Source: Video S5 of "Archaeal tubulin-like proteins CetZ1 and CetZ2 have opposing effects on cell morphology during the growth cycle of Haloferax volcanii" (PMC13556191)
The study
The authors ask what CetZ2, a tubulin-superfamily cytoskeletal protein, does in H. volcanii at different stages of batch culture, and how it relates to its paralog CetZ1. They use deletions, overproduction, GTPase active-site mutants and fluorescent tags.

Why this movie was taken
To compare tagged CetZ2 in cells with and without CetZ1. All cells are in mid-stationary phase (96 h), on agarose pads. Blue is mTurquoise2 fused to CetZ2, overproduced from a plasmid. Four panels: top left, wild type + CetZ2-mTq2; top right, ΔcetZ1 + CetZ2-mTq2; bottom left, wild type + CetZ2.E212A-mTq2; bottom right, ΔcetZ1 + CetZ2.E212A-mTq2. E212A is a point mutation expected to block GTPase activity. Fluorescence images 1 min apart for 30 min; the printed clock runs 00:00 to 00:30 (h:min). Each panel has a scale bar; its length is not stated for the movie. Brightness may not be comparable between panels.

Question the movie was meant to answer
Do the distribution of tagged CetZ2 in the cell and any change in it over 30 min depend on CetZ1 or on the GTPase site of CetZ2?

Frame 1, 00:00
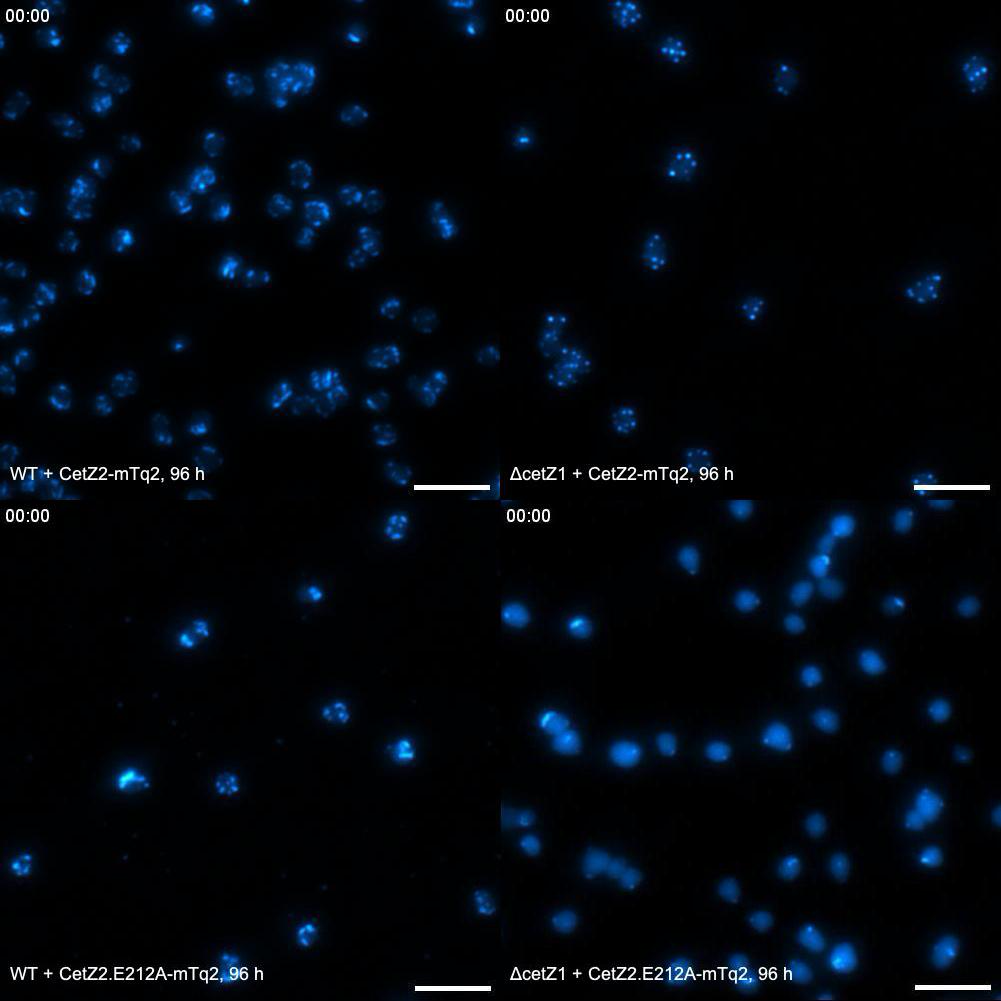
In stationary-phase *Haloferax volcanii*, CetZ2 is gathered into assemblies whose form already differs with CetZ1 and the GTPase site. CetZ proteins belong to the tubulin/FtsZ superfamily. In bacterial FtsZ, GTP-bound subunits join into filaments, and the active site for hydrolysis forms where one subunit's loop meets its neighbour's GTP pocket (PMC4603965). Blocking hydrolysis, as E212A should, often leaves polymers overly stable. CetZ1 is needed for rod shape; deleting *cetZ2* leaves rods and motility intact, though overproducing a CetZ2 GTPase mutant inhibits both (PMC9856176). The paralogs might co-assemble or share sites at the envelope.

In wild type, CetZ2-mTq2 forms many foci, short streaks and arcs, several tracing the edges of rounded, plate-like cells. Without CetZ1 it still assembles, but mostly as compact, separate puncta, so CetZ1 probably favours the extended structures. CetZ2.E212A in wild type also clusters, into foci and some thick, bright patches. Without CetZ1, the mutant fills most cells diffusely, yet many of these cells also hold a spot or short bar, often at the edge. It can therefore assemble alone, but probably needs CetZ1 to be recruited or assembled efficiently.

Overproduction and the tag could promote clustering, and differing expression levels could contribute to the diffuse signal. One frame cannot show turnover.

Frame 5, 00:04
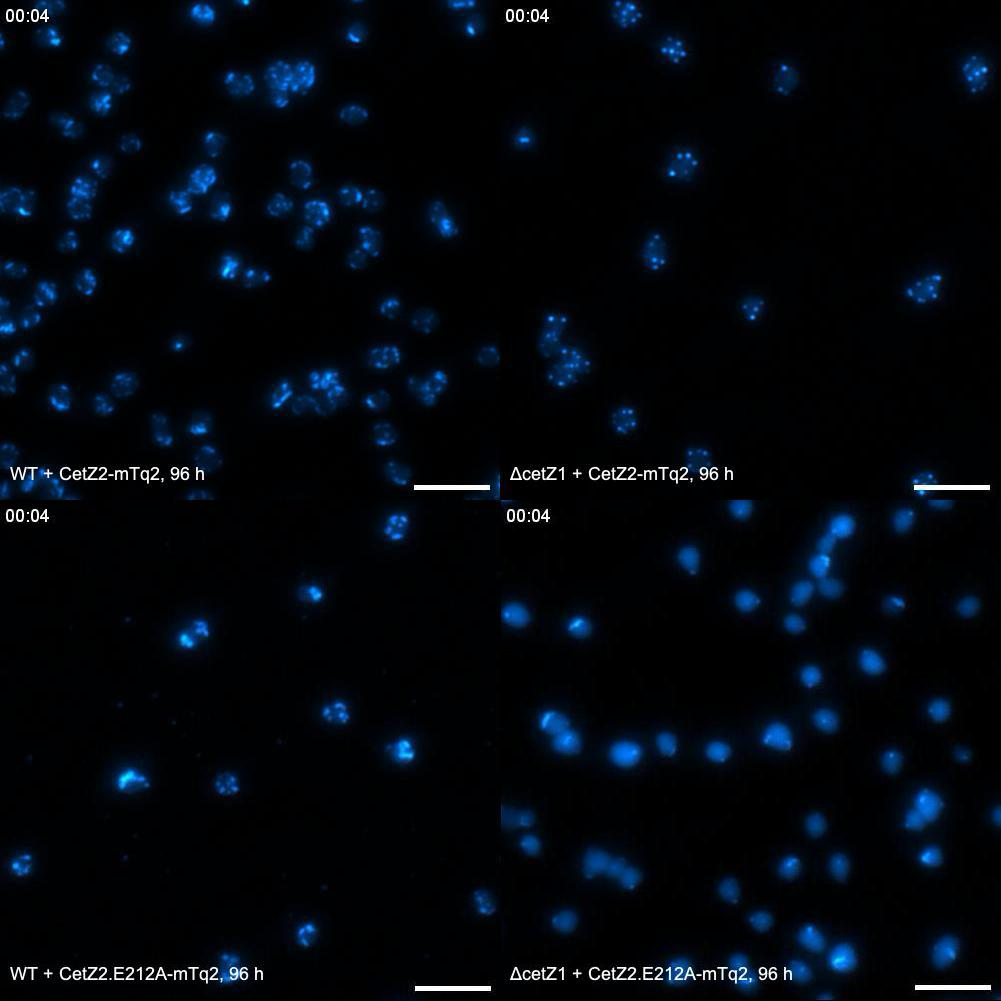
CetZ2 assemblies are being rearranged in wild-type cells within minutes, and this fast remodelling appears to need both CetZ1 and the GTPase site. In several wild-type cells that stay in place, CetZ2-mTq2 foci and short streaks brighten, fade or shift from one minute to the next. In one crowded group of cells, parallel streaks give way to a different arrangement of patches, while a long bar in a neighbouring cell persists. Subunits could be leaving and rejoining polymers, or intact polymers could be sliding along the envelope; one-minute sampling cannot separate these.

Without CetZ1, CetZ2 puncta keep the same constellation in each cell, so CetZ2 can cluster without its paralog but barely remodels. CetZ2.E212A clusters in wild type are also mostly fixed, as expected if hydrolysis is needed for turnover.

Without CetZ1, most mutant cells stay diffuse with their spots in place, but two begin to change. In one, a compact edge spot spreads along the edge into a short bar; in another, a blurred clump narrows into a bar. This could be slow polymer growth from an existing seed, or the cells settling or rolling on the pad. Rapid exchange within the diffuse pool would be invisible here.

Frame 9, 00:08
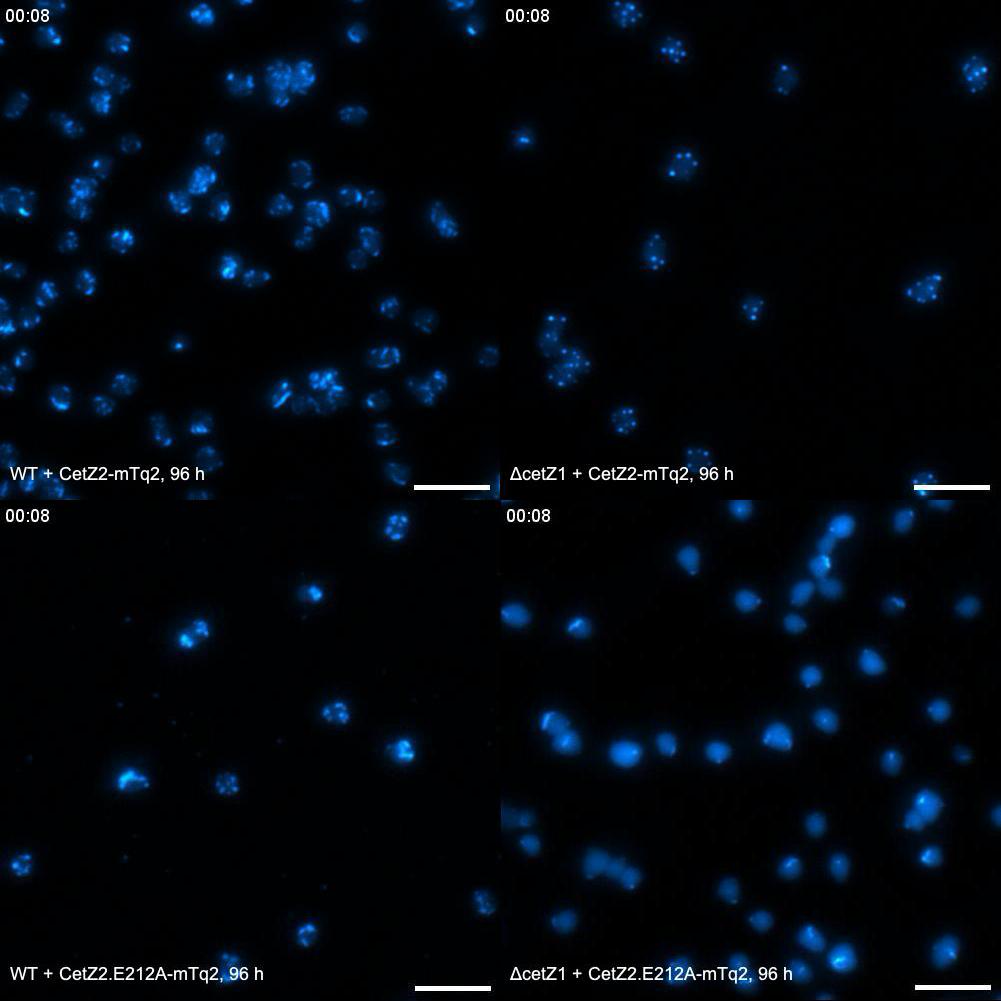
CetZ2 in wild-type cells keeps changing form as well as position: subunits or short polymers appear to be reorganized into longer structures. In one cell that stays in place beside the crowded group, CetZ2-mTq2 goes from separate patches to several roughly parallel streaks across the cell, clearest in the last two minutes. In the crowded group itself, a short bright bar forms at the edge of one cell, while the long bar in its neighbour persists and sharpens. Short polymers may be elongating, or joining and aligning; a small roll of a cell could contribute, though outlines hardly change. The wild-type panel as a whole is now about 17% brighter than at the start, so some added or newly maturing protein, or a focus change, is possible. Patterns that rearrange within a cell still point to redistribution.

Without CetZ1, CetZ2 puncta hold their places, as do the E212A clusters in wild type. The mutant without CetZ1 remains diffuse, but the edge bar and the narrowing bar seen earlier have lengthened further. Fast remodelling thus needs both CetZ1 and an intact GTPase site, whereas slow, one-way bar growth may need neither. Whether CetZ1 acts directly is not shown.

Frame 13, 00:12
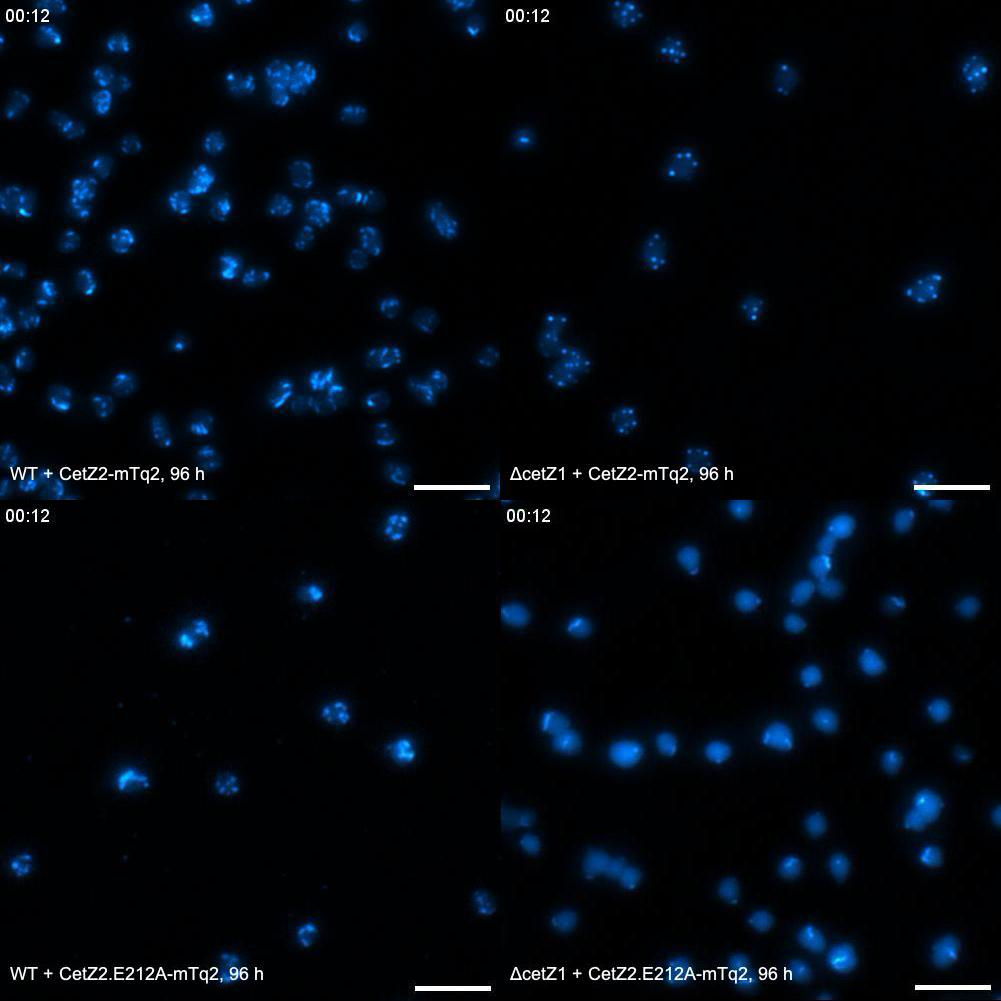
In wild-type cells, CetZ2 assemblies are being taken apart as well as built, side by side with structures that last. In a separate cell, a thick bright cluster begins to give way by 00:10 to smaller foci spread across the cell. In a pair of touching cells, a thin bar becomes distinct on one side of the contact, facing a thicker bar on the other side; shared envelope contact might favour assembly there. The cell with parallel streaks keeps several, but their spacing and brightness change. In the crowded group, the long bar holds its length and brightness and the new short bar keeps brightening, so extended structures are not all short-lived. With gains and losses in neighbouring cells at once, focus drift is an unlikely sole cause. Subunit exchange, or breakage and bundling of filaments, probably underlies this.

CetZ2 puncta without CetZ1, and E212A clusters in wild type, keep their arrangements. E212A clusters therefore form with CetZ1 present but do not visibly remodel, suggesting that the GTPase site matters more for turnover than for clustering there. The mutant without CetZ1 stays mostly diffuse, with its edge bar still lengthening.

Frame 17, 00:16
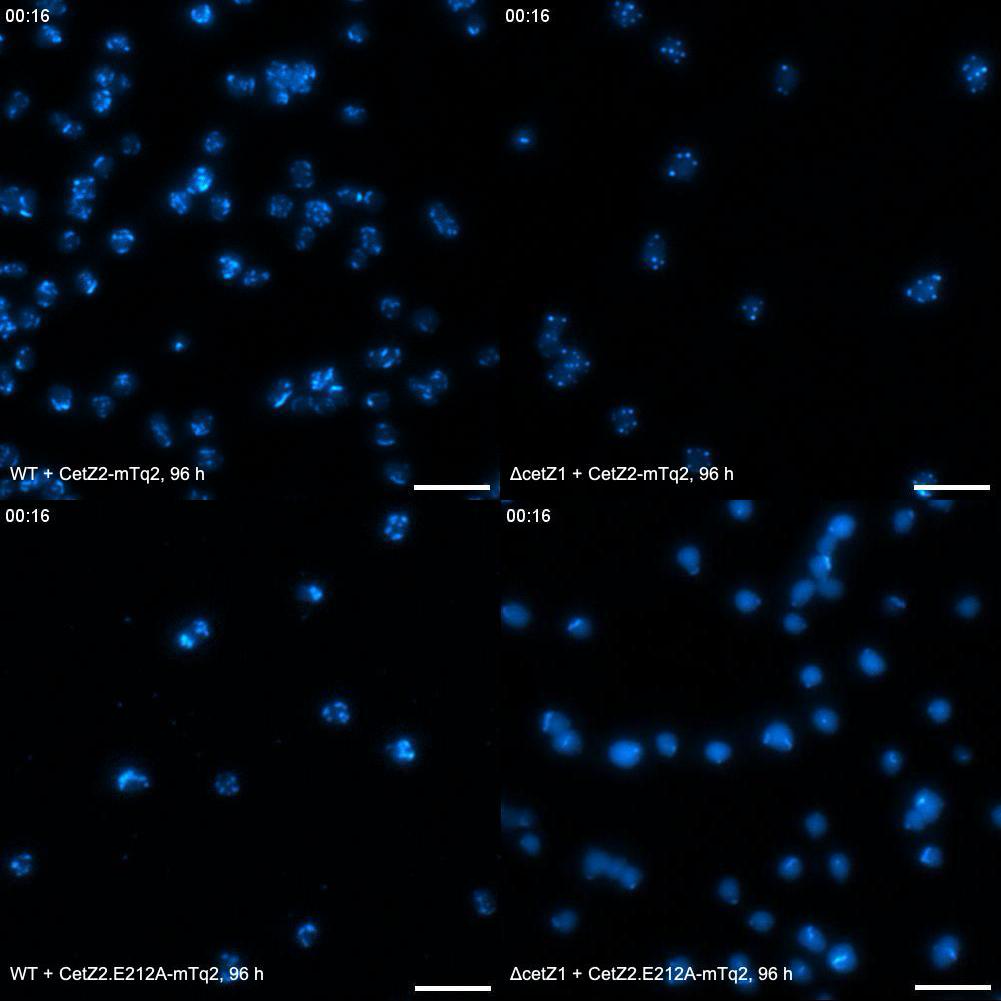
CetZ2 in wild-type cells continues to pass between compact and extended forms in both directions, with no sign of settling toward one end state. In one of three touching cells, scattered CetZ2-mTq2 patches merge by 00:14 into a bright curved band with a dark centre; by 00:16 the centre is filling in and a small patch has separated from one end. This looks like partial rearrangement of one structure rather than its loss. Nearby, thick, joined bands in another cell begin to loosen, while the cell whose cluster split earlier gathers foci into a short band across its middle. In the cell with parallel streaks, two streaks come to dominate as the others weaken. Polymers could be exchanging subunits, or short filaments could be bundling and separating.

CetZ2 puncta without CetZ1 still hold their places, and E212A clusters in wild type change slightly in outline at most. The mutant without CetZ1 keeps its diffuse pool. Its edge spot that spread earlier is now a bar about twice its starting length, with little further growth in this interval. Such bars show that E212A can assemble without CetZ1, so its dependence is strong but not absolute.

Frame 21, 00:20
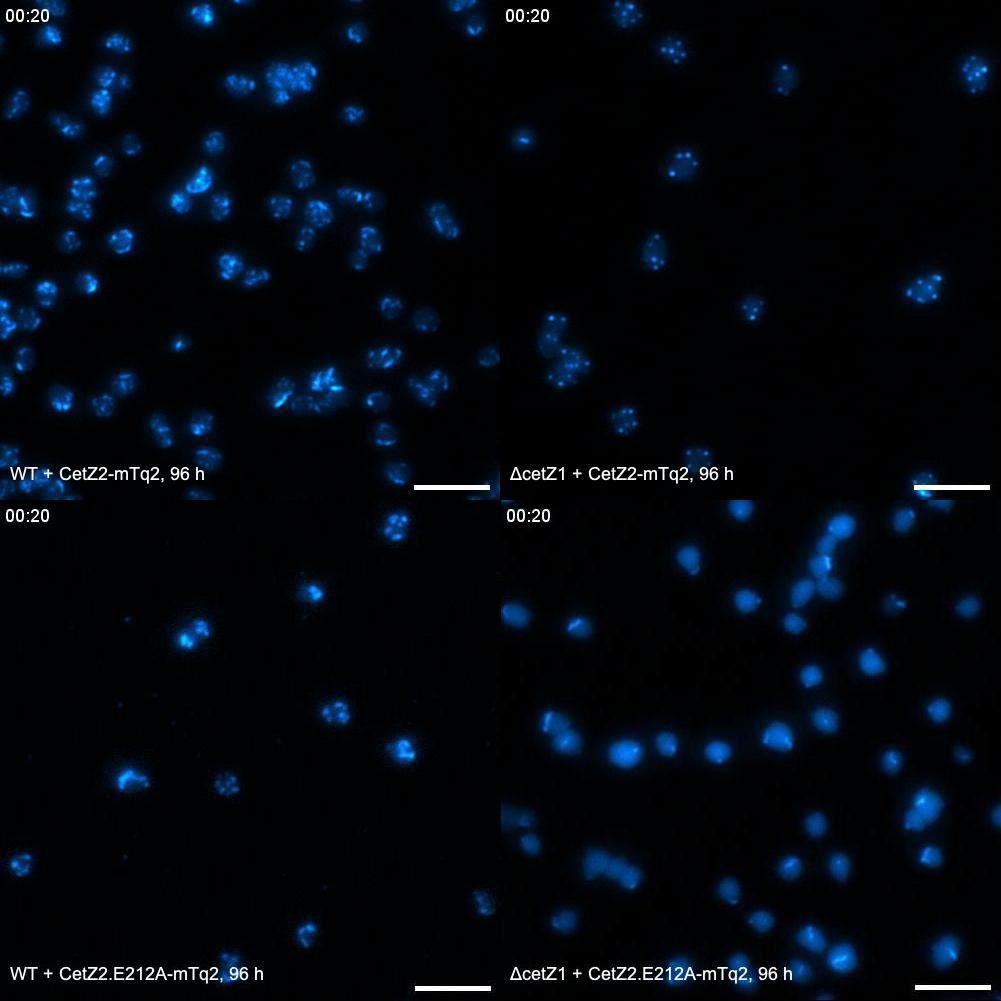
Wild-type cells keep redeploying CetZ2 between the cell interior and the edge, with some assemblies changing in minutes while others last. In an isolated round cell, the band of CetZ2-mTq2 across the middle is gone by 00:18, leaving foci and arcs around the rim through 00:20. In the group of three touching cells, the end patch and main body of the curved band join again into a smoother band along the cell edge. Nearby, the thick bands that were loosening open into separate foci and a small ring. Such two-way change fits repeated rearrangement of the same protein better than one-way aggregation. In the crowded group, the long bar persists while the patch beside it in the same cell fades, so assemblies in one cell can differ in stability; bundling or envelope attachment might protect some.

CetZ2 puncta without CetZ1 still hold their positions after 20 minutes. E212A clusters in wild type show only slight outline changes, and the mutant without CetZ1 stays mainly diffuse with its bars in place. Illumination and time on the pad therefore do not by themselves cause the wild-type rearrangements.

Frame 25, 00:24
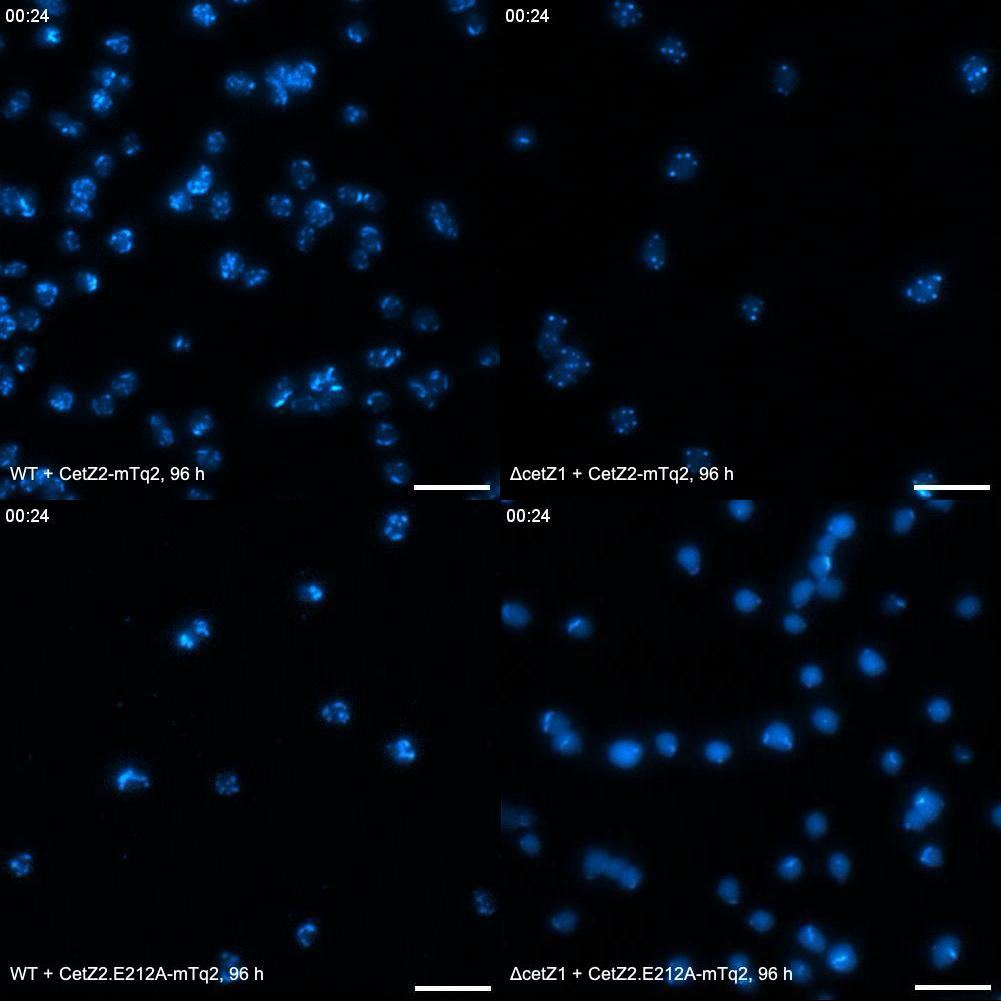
CetZ2 in wild-type cells is still passing between extended and dispersed forms, with no sign of slowing after 24 minutes. A round cell loses its thick edge patches to smaller foci, while a small cell turns a compact spot into a short bright bar. In the group of three touching cells, the lower part of the curved CetZ2-mTq2 band stays along the edge while its upper arm weakens and patches gather inside, so part of one assembly is remodelled as the rest persists. Gains alongside losses, in a panel that is brightening overall, argue against bleaching as the cause and make focus drift an unlikely main one. Subunit exchange or the bundling and separation of short filaments could do this. In the crowded group the bars remain, but signal in the long bar has shifted toward one end, so longer-lived assemblies may also be slowly exchanging material.

CetZ2 puncta without CetZ1 and E212A clusters in wild type show no clear change. In the mutant without CetZ1, the bars that lengthened earlier now simply persist in a diffuse pool, so the contrast between strains holds.

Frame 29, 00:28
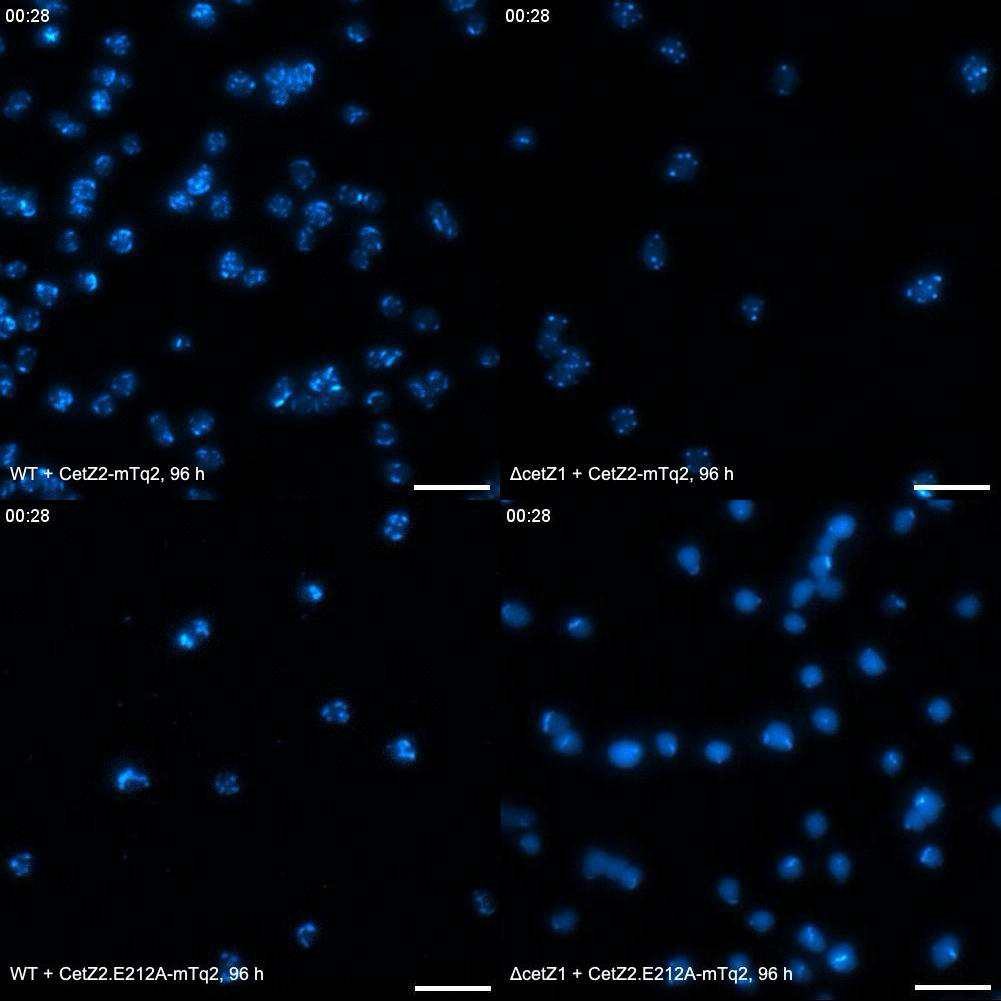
CetZ2 assemblies in wild-type cells are still being remodelled, and in one cell a compact patch now spreads along the envelope and partly into the cytoplasm. This round cell carries a very bright CetZ2-mTq2 patch at its rim until about 00:26; by 00:28 the patch has flattened into a dimmer arc along the same rim, over an even haze. The cell's total signal hardly changes meanwhile, so the protein is redistributed rather than lost. Polymers could be releasing subunits into a soluble pool, or a bundle could be loosening and spreading along the membrane. In the large cell cluster, bright patches are redistributed into streaks and arcs along cell edges. Change is patchy: paired bars facing each other across the contact of two touching cells, and bright bars in the crowded group, persist, so disassembly probably depends on local bundling or attachment.

CetZ2 puncta without CetZ1 and E212A clusters in wild type keep their arrangements. The mutant without CetZ1 stays diffuse with its bars in place, showing no visible disassembly where it does assemble.

